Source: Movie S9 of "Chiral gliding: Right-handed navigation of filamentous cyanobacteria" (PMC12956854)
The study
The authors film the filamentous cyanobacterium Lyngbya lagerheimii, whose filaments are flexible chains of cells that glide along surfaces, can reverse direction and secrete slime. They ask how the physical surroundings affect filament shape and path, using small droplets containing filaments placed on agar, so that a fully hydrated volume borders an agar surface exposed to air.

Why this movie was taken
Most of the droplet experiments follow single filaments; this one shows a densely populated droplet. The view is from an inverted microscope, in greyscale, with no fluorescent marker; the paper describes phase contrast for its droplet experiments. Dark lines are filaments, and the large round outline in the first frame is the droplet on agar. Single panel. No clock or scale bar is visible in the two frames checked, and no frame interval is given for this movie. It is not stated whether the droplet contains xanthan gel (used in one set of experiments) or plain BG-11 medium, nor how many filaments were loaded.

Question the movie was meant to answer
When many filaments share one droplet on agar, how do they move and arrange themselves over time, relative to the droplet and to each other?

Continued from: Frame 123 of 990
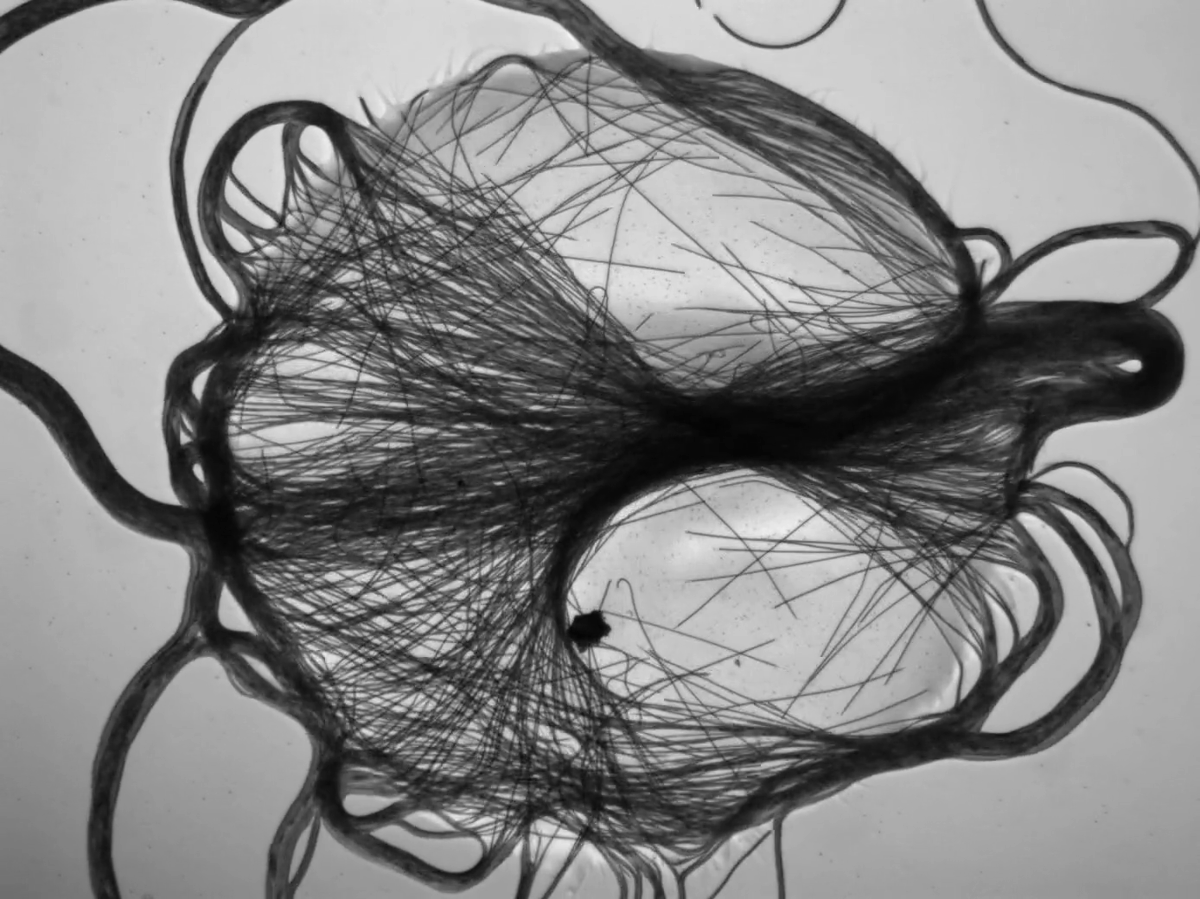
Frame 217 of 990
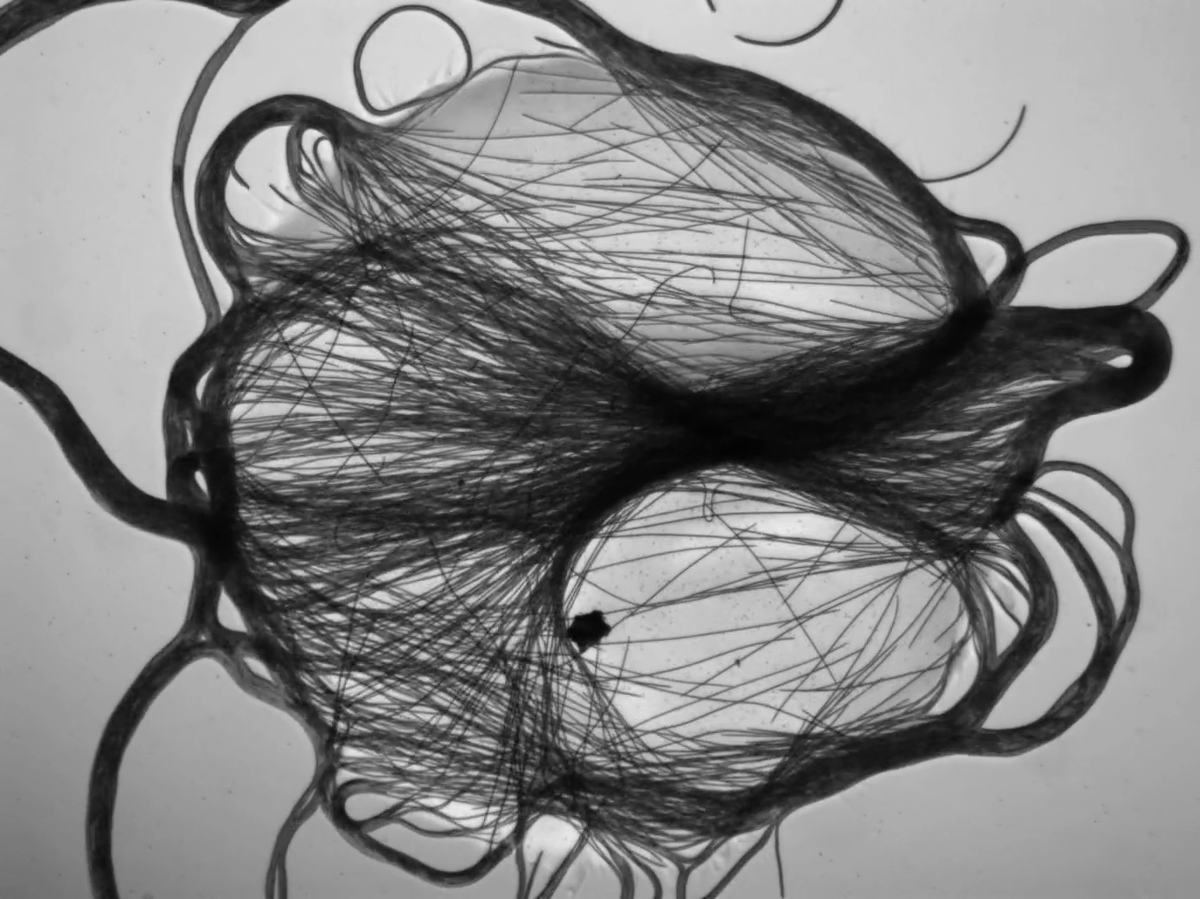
The network is settling into persistent routes that individual filaments keep entering and leaving. In the clearing between fan and rim, scattered strands give way to many nearly parallel ones spanning from the far-side loop to the clump-side rim. This extends underwater alignment to sparser regions; filaments probably enter already aligned by the bands, though collisions or tension could contribute. In the fan, lens-shaped gaps shift and become more numerous, so its bundles exchange members rather than lock together. The hairpin has gone, so that buckle was temporary.

Outside, a filament emerges, circles clockwise and meets the rim again; its loop then keeps its shape, as if the strand follows its own track. Another strand withdraws, then a tip returns and curves clockwise to the rim, probably after a reversal. Both support turning bias as a route to recapture.

The major agar bands barely move, but the clump-side lobe draws back and opens into separate strands at its base, consistent with continued draining.

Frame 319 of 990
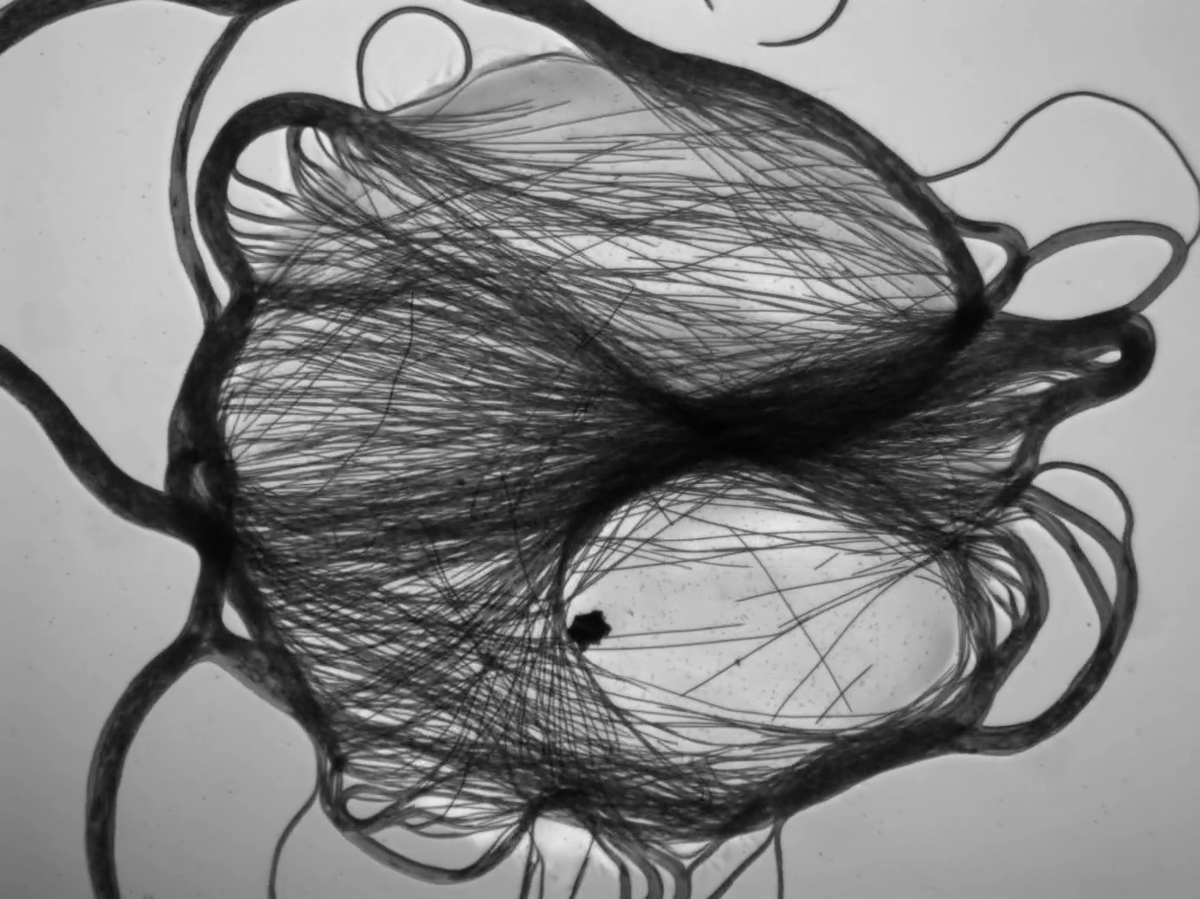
Filaments are being redistributed through a network whose framework barely changes. The clearing beside the far-side loop fills with nearly parallel strands while the one by the dark particle thins a little, so immersed traffic probably depends on which bands feed each side. Along the far-side rim, neighbouring strands close most of their gaps and fuse into one band, as capillary attraction or shared slime would do. The clump-side lobe keeps shrinking, and the band beside it loosens into strands.

On the agar, one strand extends outward, draws back, then re-extends along almost exactly the same S-shaped line, as a residual slime or wetted track would allow. It draws back again and only then takes a tighter clockwise course, which reaches a neighbouring loop. Another glides in from outside and withdraws. Repeated reversal thus lets a filament retrace its path, leave it, and gain new chances at capture.

Brief hairpins appear and vanish at the core's edge and in the filling clearing, so buckling does not require the particle. One crosswise strand in the fan hardly moves as its neighbours rearrange; it is probably stuck or at another depth, and its stillness argues against bulk flow.

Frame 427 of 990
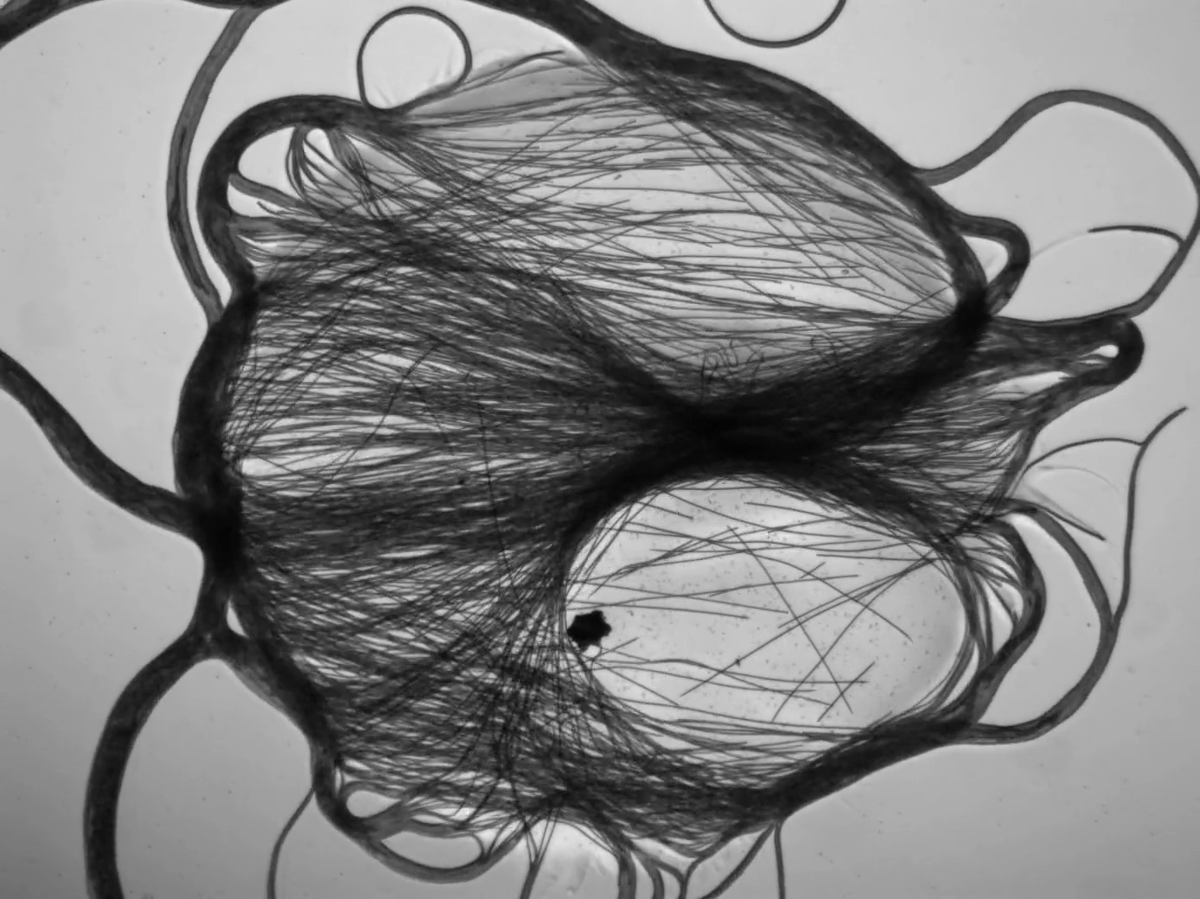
A filament now crosses an abandoned track from end to end, the clearest sign yet that residual slime or a wetted groove can guide one with no leader present. Beyond the clump, the thin outer arc thickens into a band while the loop beside it drains, leaving a faint trace. A tip then emerges from the small loop at the rim, follows the trace to the outer arc in about ten frames and joins it; its tail has since left the rim loop and is following along the same line. In Phormidium on agar, filaments also retrace their trail when they move back and forth (PMC4284469).

Guidance remains optional: lower down, another arc loses its connection to the rim, also leaving a trace, and its free end then extends away from the old curve and is met by a new strand from the rim.

Along the far-side rim, a small gap closes as strands fuse, while the fan's gaps keep rearranging. The clearing by the particle partly refills with strands in several directions. Tight coils appear late at the core's edge, probably filaments buckling as their cells push against a blocked end. The main framework persists, but the hooked lobe keeps thinning: its darkest area falls by about two fifths.

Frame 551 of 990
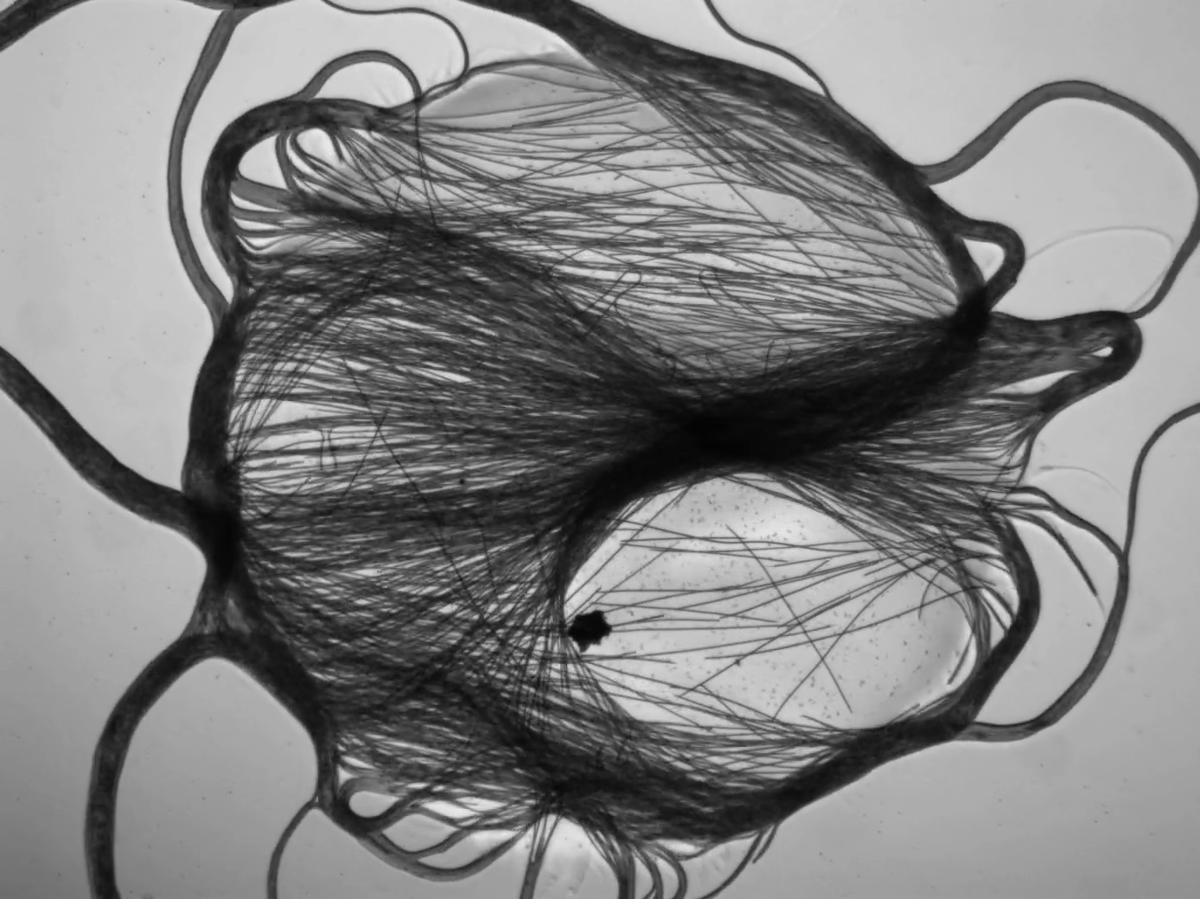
The filaments keep dismantling temporary loops and rejoining longer-lived bands. On the far side, the small closed loop on the agar opens: its free end draws back toward the rim, returns along the same curve, then leaves it for open agar, so its old track guides it only part of the way. A new loop from the neighbouring band curves clockwise to the rim and sends strands nearly straight across the aligned fan, further evidence that curvature relaxes on immersion. Nearby, another loop that had only dipped toward the droplet opens, and a strand reaches and joins the rim band.

Beyond the clump, the filament on the abandoned track completes its crossing as its tail glides into the outer arc, leaving the trace visible and empty. Lower down, the inner of two arcs empties in the same way into the large arc, and its trace is being re-entered by new tips from the rim by the end.

In the clearing by the particle, many strands run toward the clump-side rim, as expected if supply sets their direction. Hairpins keep changing at the core's edge, and one appears in the fan, so buckling remains local and transient. Overall, filaments cover somewhat less of the agar while the droplet darkens, so more are probably returning than leaving.

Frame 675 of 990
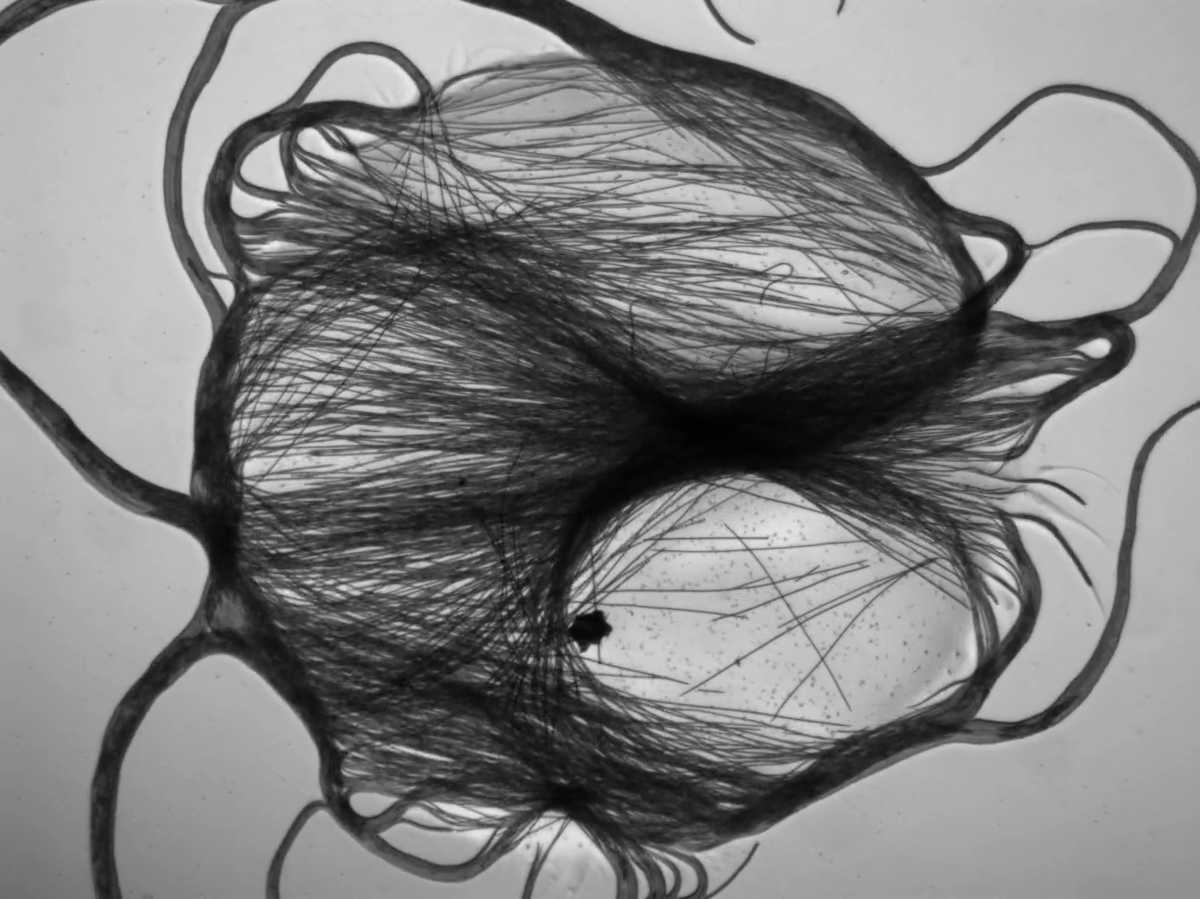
Abandoned agar tracks remain usable, and filaments keep entering this one from the same end. Beyond the clump, a strand again leaves the small rim loop and follows the faint trace until it bridges to the outer arc, repeating the earlier crossing. Its tip briefly backs off from the arc and rejoins, so reversal is possible on the track. The slime or groove probably guides, while the crowded rim loop supplies the entrants. Meanwhile the outer arc thins near the rim, so supply is still shifting.

Connections also keep breaking. Lower down, arcs lose their links, leaving traces and free tips; on the far side, one strand lets go of the rim and leaves, while another detaches, rejoins and then draws back. Reversal probably explains this, showing that capture is not permanent. Even so, the balance now favours the droplet: filaments cover about a quarter less agar than when the outer network was largest, while the immersed mesh has thickened.

Where the far-side loop meets the rim, several straight strands now splay across the fan, so immersed alignment is renewed locally rather than universal. The clearing by the particle thins again, yet two oblique strands barely move, one of them in place since about frame 220; they are probably stalled or stuck.

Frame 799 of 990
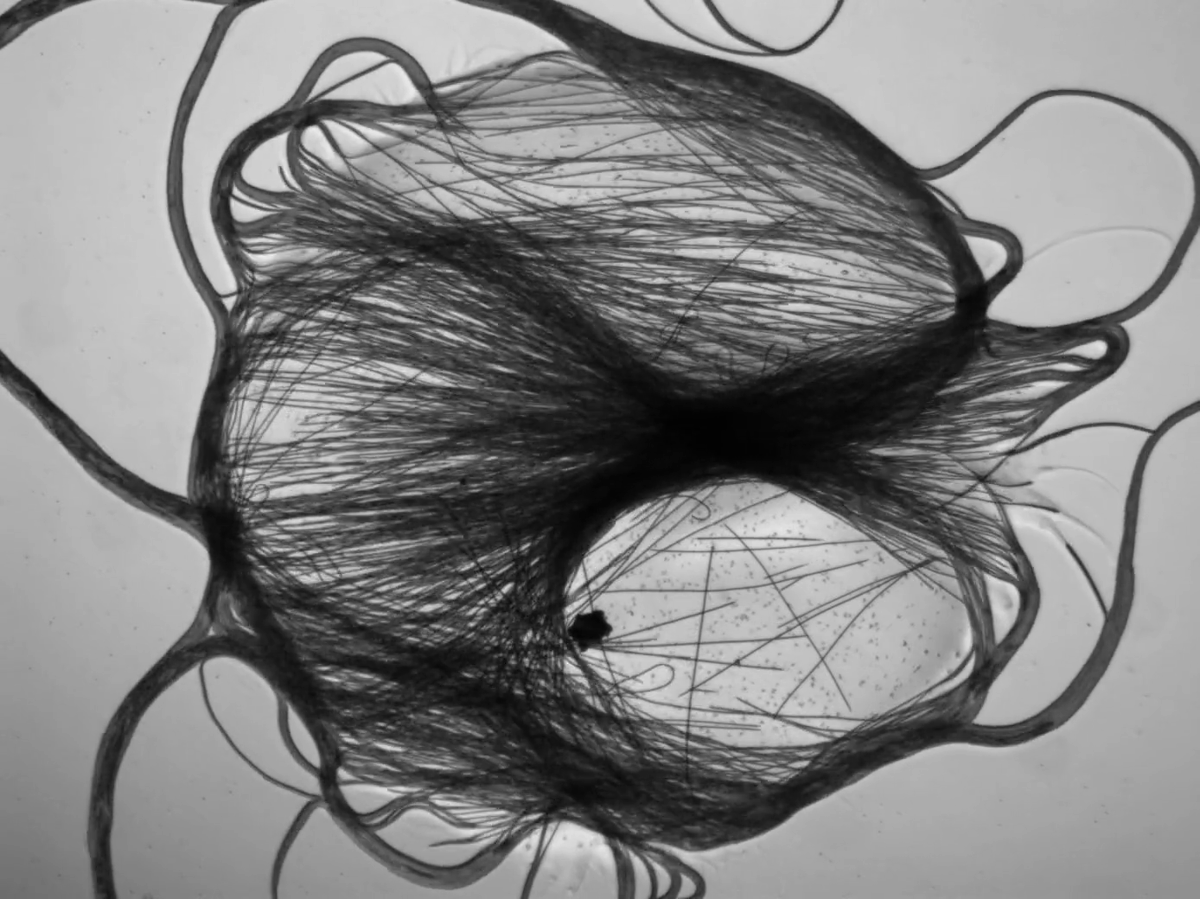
The filaments keep reusing agar tracks while the strands on them come and go. Beyond the clump, the bridge to the outer arc parts at the far end, draws back toward the rim and re-advances on the same trace, probably by two reversals. Meanwhile a second filament from the rim takes a higher, separate course to the same arc. The first strand's tail then glides off into the outer arc; the second breaks and retreats, leaving no trace comparable to the old one, so a lasting mark may need heavy or prolonged traffic.

Lower down, a tip crosses to the same large arc, and the end of a departing strand still lies along another old trace. Outside the rim elsewhere, an arc closes, opens and closes again on nearly the same course, so the track outlasts each occupant.

On the far side, a free tip curves clockwise into the rim junction, making a new loop. The straight strands that splayed across the fan have mostly gone while the small loop that fed them thickens; filaments may have withdrawn into it. The larger loop, outer arc and rim band there all thin, so even the persistent framework is losing members, probably to the droplet.

In the clearing by the particle, a long strand arrives across the others and hairpins form, yet the two oblique strands stay put, strengthening the case that they are stuck or stalled.

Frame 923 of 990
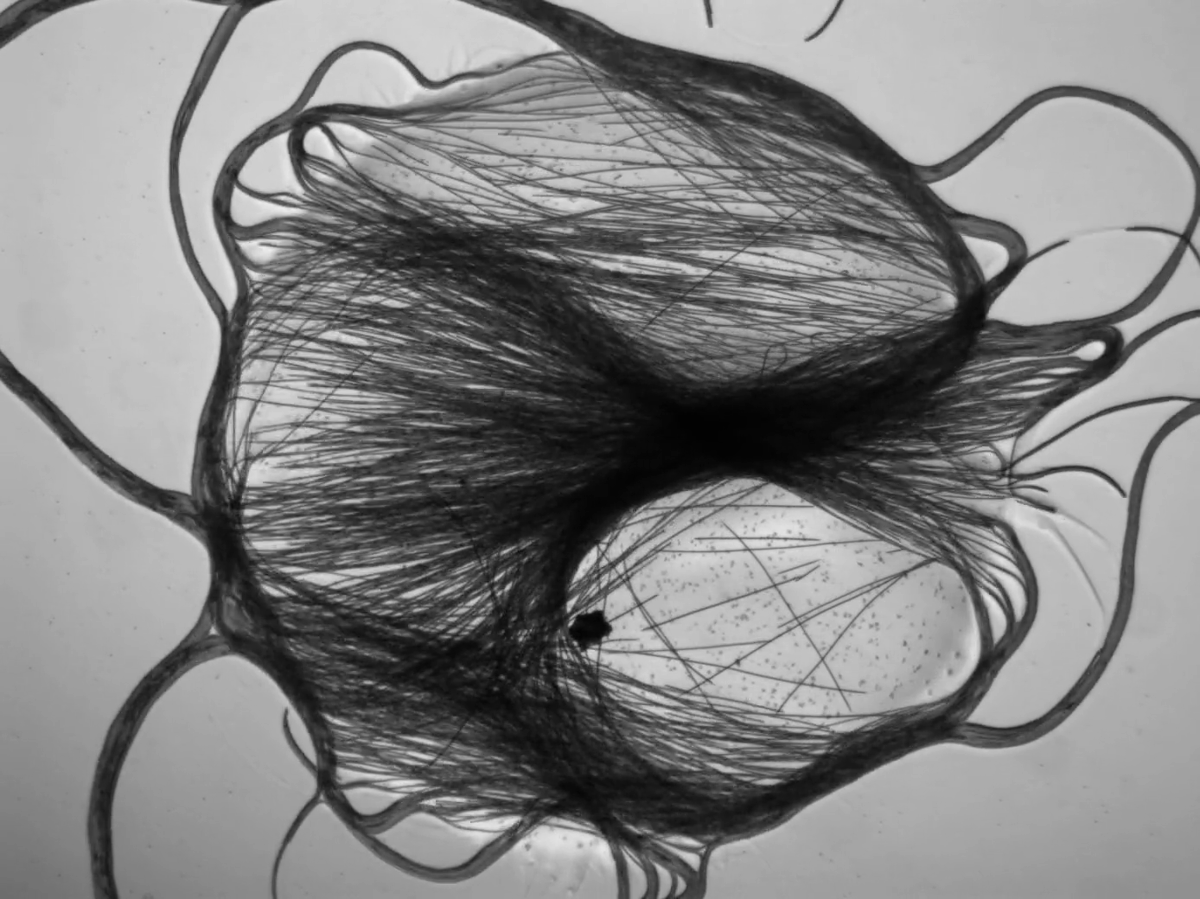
Filaments are still testing and abandoning exits while the outer bands slowly thin. Beyond the clump, tips from the rim loop twice advance along most of the faint trace and withdraw, and one between them veers off across open agar. A third filament then follows the trace all the way and crosses over the outer arc; its tail is now moving off as a follower enters behind it, leaving a gap between them. Both are travelling away from the rim, so a slime or wetted track serves repeated outings, and reversal brings some filaments back along it.

Lower down, the link to the large arc breaks and re-forms, then several tips spread from almost one point on the rim. Filaments probably share an exit where the edge is already breached, and the longer ones bend clockwise, so the turning bias persists. Nearby, a strand leaves an old trace empty.

Elsewhere on the agar, two loops open into free ends, and one tip withdraws toward the rim, probably after reversal. The core, paler for much of the middle of the movie, is growing darker again as the agar empties, consistent with net return to the droplet.

In the fan, a long hairpin grows beside the far-side rim and later disappears, so even aligned regions allow transient buckling. By the particle, the two oblique strands remain nearly fixed as others leave.

